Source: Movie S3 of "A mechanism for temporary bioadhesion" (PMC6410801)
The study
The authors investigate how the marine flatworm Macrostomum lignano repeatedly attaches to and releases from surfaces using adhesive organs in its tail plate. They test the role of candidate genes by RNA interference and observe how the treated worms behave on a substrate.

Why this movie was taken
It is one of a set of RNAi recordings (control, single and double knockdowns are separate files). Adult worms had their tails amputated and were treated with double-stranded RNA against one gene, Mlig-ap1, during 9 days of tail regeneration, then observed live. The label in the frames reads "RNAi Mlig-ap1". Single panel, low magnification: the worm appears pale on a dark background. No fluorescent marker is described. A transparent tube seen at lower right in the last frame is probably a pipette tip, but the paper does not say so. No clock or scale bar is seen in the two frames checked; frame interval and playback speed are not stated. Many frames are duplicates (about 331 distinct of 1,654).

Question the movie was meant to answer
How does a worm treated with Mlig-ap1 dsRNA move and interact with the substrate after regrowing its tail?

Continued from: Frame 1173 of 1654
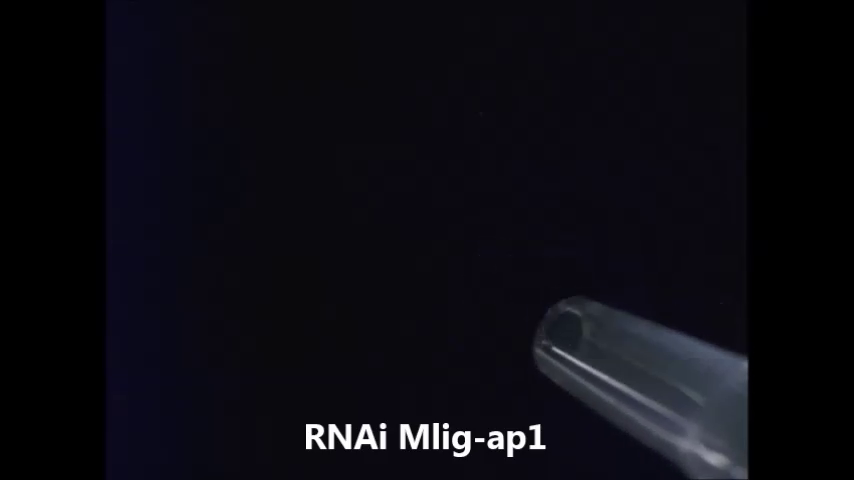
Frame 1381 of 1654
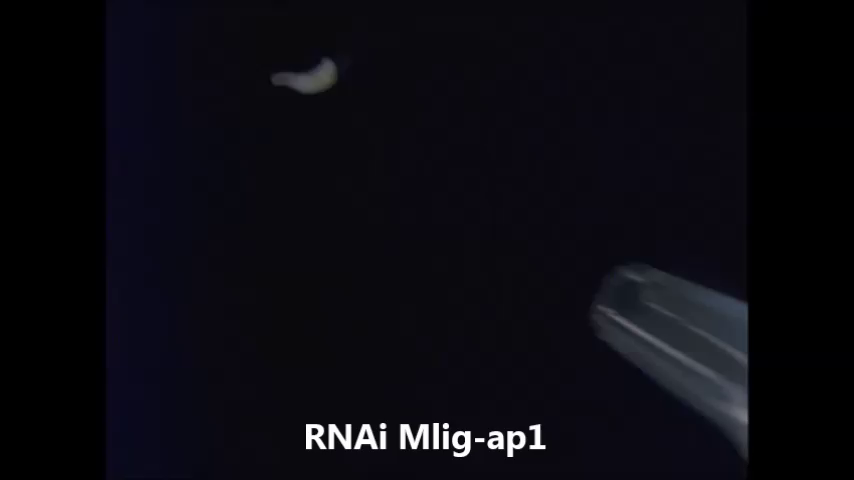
The worm is shot out of the pipette and found again some distance away. After a long spell with an empty dish and a nearly still tip, a blurred body appears for a moment several body lengths ahead of the mouth and has left the field by the next distinct image. It was therefore held in the tube, out of sight, and the jet that returned it was far stronger than the previous one.

The field then shifts, carrying a small speck across the view and bringing the worm in from the edge, so the dish was probably moved to find the animal. The speck is debris, since the two are in view together. The worm bends through a compact curl and comes to a shallow S, with its narrow pale end, probably the head, extended and the gut-bearing rear hooked.

Its body-wall muscles thus relax and act again even after this violent release. Repeated recovery makes general injury a weaker explanation for the losses than poor grip after *Mlig-ap1* knockdown. Whether the tail plate has touched down or attached cannot be seen, and the approaching tip has not yet tested it.

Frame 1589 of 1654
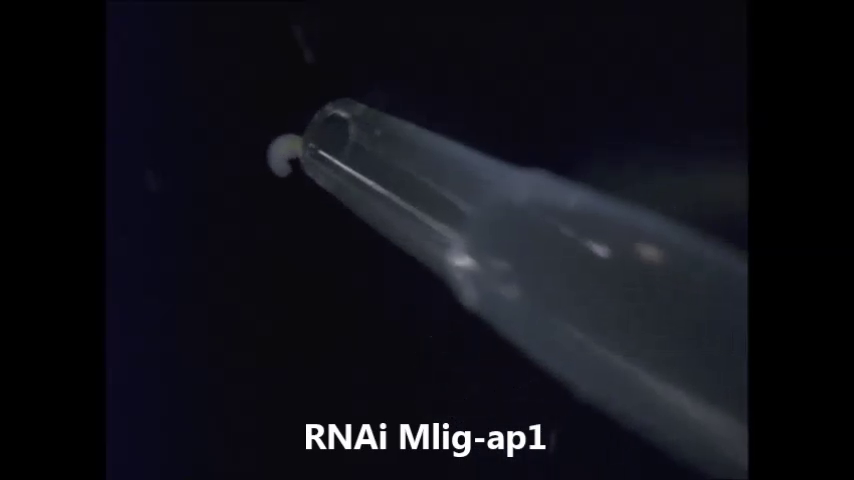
The worm goes through another full cycle, a fifth loss and another release, and still fails to show a lasting hold. With the pipette about a body length away, it bends in an S and then hooks its head, its gut-bearing rear toward the opening. In the next distinct image it is gone and the tip is still, as expected of suction. After the tip withdraws and rests, a blurred worm flashes past several body lengths ahead of the mouth and out of view, which is the animal being expelled again. The bright spots inside the tube persist while the worm is outside, so they are reflections rather than a captured animal.

The pipette is then moved about over empty dish. A tightly curled worm slides into view as the field shifts, the faint debris moving with it, so the dish was probably moved to find it. The tip reaches its rear, and the worm bends into a C against the rim and is displaced by up to about one curled width, probably nudged; no taut trunk shows resistance by the tail. Repeated loss fits poor load-bearing after *Mlig-ap1* knockdown, but attachment beforehand remains unproven.

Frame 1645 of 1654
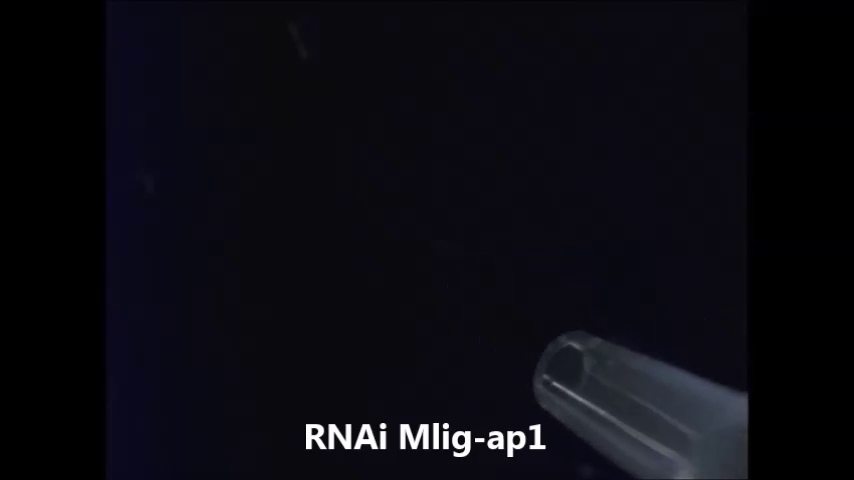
The worm is lifted off the dish and drawn into the pipette, the sixth loss and the plainest view of where it goes, so its tail plate does not resist suction. A moment after lying curled against the rim, it has left the dish, and a blurred, pale oval with a gut-like centre, about the size of the contracted worm, appears in the wide part of the tube. It then passes out of view, and the withdrawing tip uncovers bare dish while nearby debris stays close to its place.

The passage through the narrow part of the tip is too quick to be caught, which explains why the tube looked empty after earlier uptakes.

Easy removal without visible stretching fits *Mlig-ap1* knockdown leaving substrate-bound glue poorly linked to the anchor cells' glycocalyx. The worm's repeated bending argues against general paralysis. Whether the tail was attached before this pull is unseen, but in the control recording of the same set the worm stays on the dish even when the pipette mouth encloses its rear, so what is missing here is probably the hold itself.

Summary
*Macrostomum lignano* glides on epidermal cilia, steers with body-wall muscles and holds on with tail-plate adhesive organs. In the study's model, Mlig-ap2 binds the substrate, Mlig-ap1 links it to the anchor cells' glycocalyx, and a releasing secretion breaks that link. No clock is shown, so times are frame numbers.

The worm unfolds and explores by frame 45, then makes head-led glides and tight U-turns through frame 465, its tail following freely, and glides out of view by about 541. From about 571 the magnification is lower, probably after an edit, and the worm, presumably the same one, is repeatedly expelled from a pipette and taken up again. It is released at about 574, 775, 910, 1054, 1315 and 1483, and lost at about 643, 838, 964, 1156, 1432 and 1594. Suction is seen directly at 643, as a streak entering the rim, and at 1594, as a body inside the tube; it is inferred for the other four. Each release leaves the worm about 50 to 120 frames before the next pull. It bends actively each time, but no frame shows a trunk stretched from a held tail.

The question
The movie answers this quite clearly for one animal. The treated worm moves well: it glides, shortens, turns and steers (frames 45–465), so gross paralysis does not explain its behaviour. It shows no load-bearing grip: six out of six approaches of the pipette remove it, with no body left on the dish afterwards. In the control recording of the same set, a worm handled with the same kind of pipette remains in view in every sampled frame, even with its rear inside the mouth. The Mlig-ap2 recording, in contrast, shows a worm drawn into the tube in the same way. This fits other reports that knockdown of either gene gives a non-adhesive *M. lignano* (PMC8621496), and poor coupling between glue and anchor cells. The movie itself does not show at which layer the glue fails, whether the tail touched down before each pull, how strong the flow was, or that knockdown succeeded. Several animals and a calibrated pull are needed.

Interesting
First, after its release at about 1054 the worm stays within about a third of a body length while the head sweeps widely (1054–1137). This could be a weak residual tail contact, perhaps from remaining protein, or merely circling. In three other *Macrostomum* species ap1 knockdown reduced attachment while ap2 knockdown abolished it (PMC8621496), so a residual hold is conceivable. Confidence is low. High-magnification imaging of the tail plate under calibrated flow, compared with worms lacking adhesive organs, could separate these.

Second, the worm appears as a compact ball and moves with the pipette mouth just before its fourth loss (1144–1156). Touch or flow may trigger longitudinal muscle contraction, or the worm may be turned end-on as it is drawn in. Confidence is low to moderate, because refraction distorts its shape. Flow pulses without a nearby tip, filmed at high speed, would test this.

Third, long glides dominate early (45–541), whereas curling and turning in place dominate between pulls (784–1137 and 1369–1588). The control worm also shortens and curls near the pipette while staying attached, so curling is probably a response to handling rather than a result of the knockdown. Confidence is moderate, from one animal of each. Tracking disturbed and undisturbed worms of both kinds would test this.

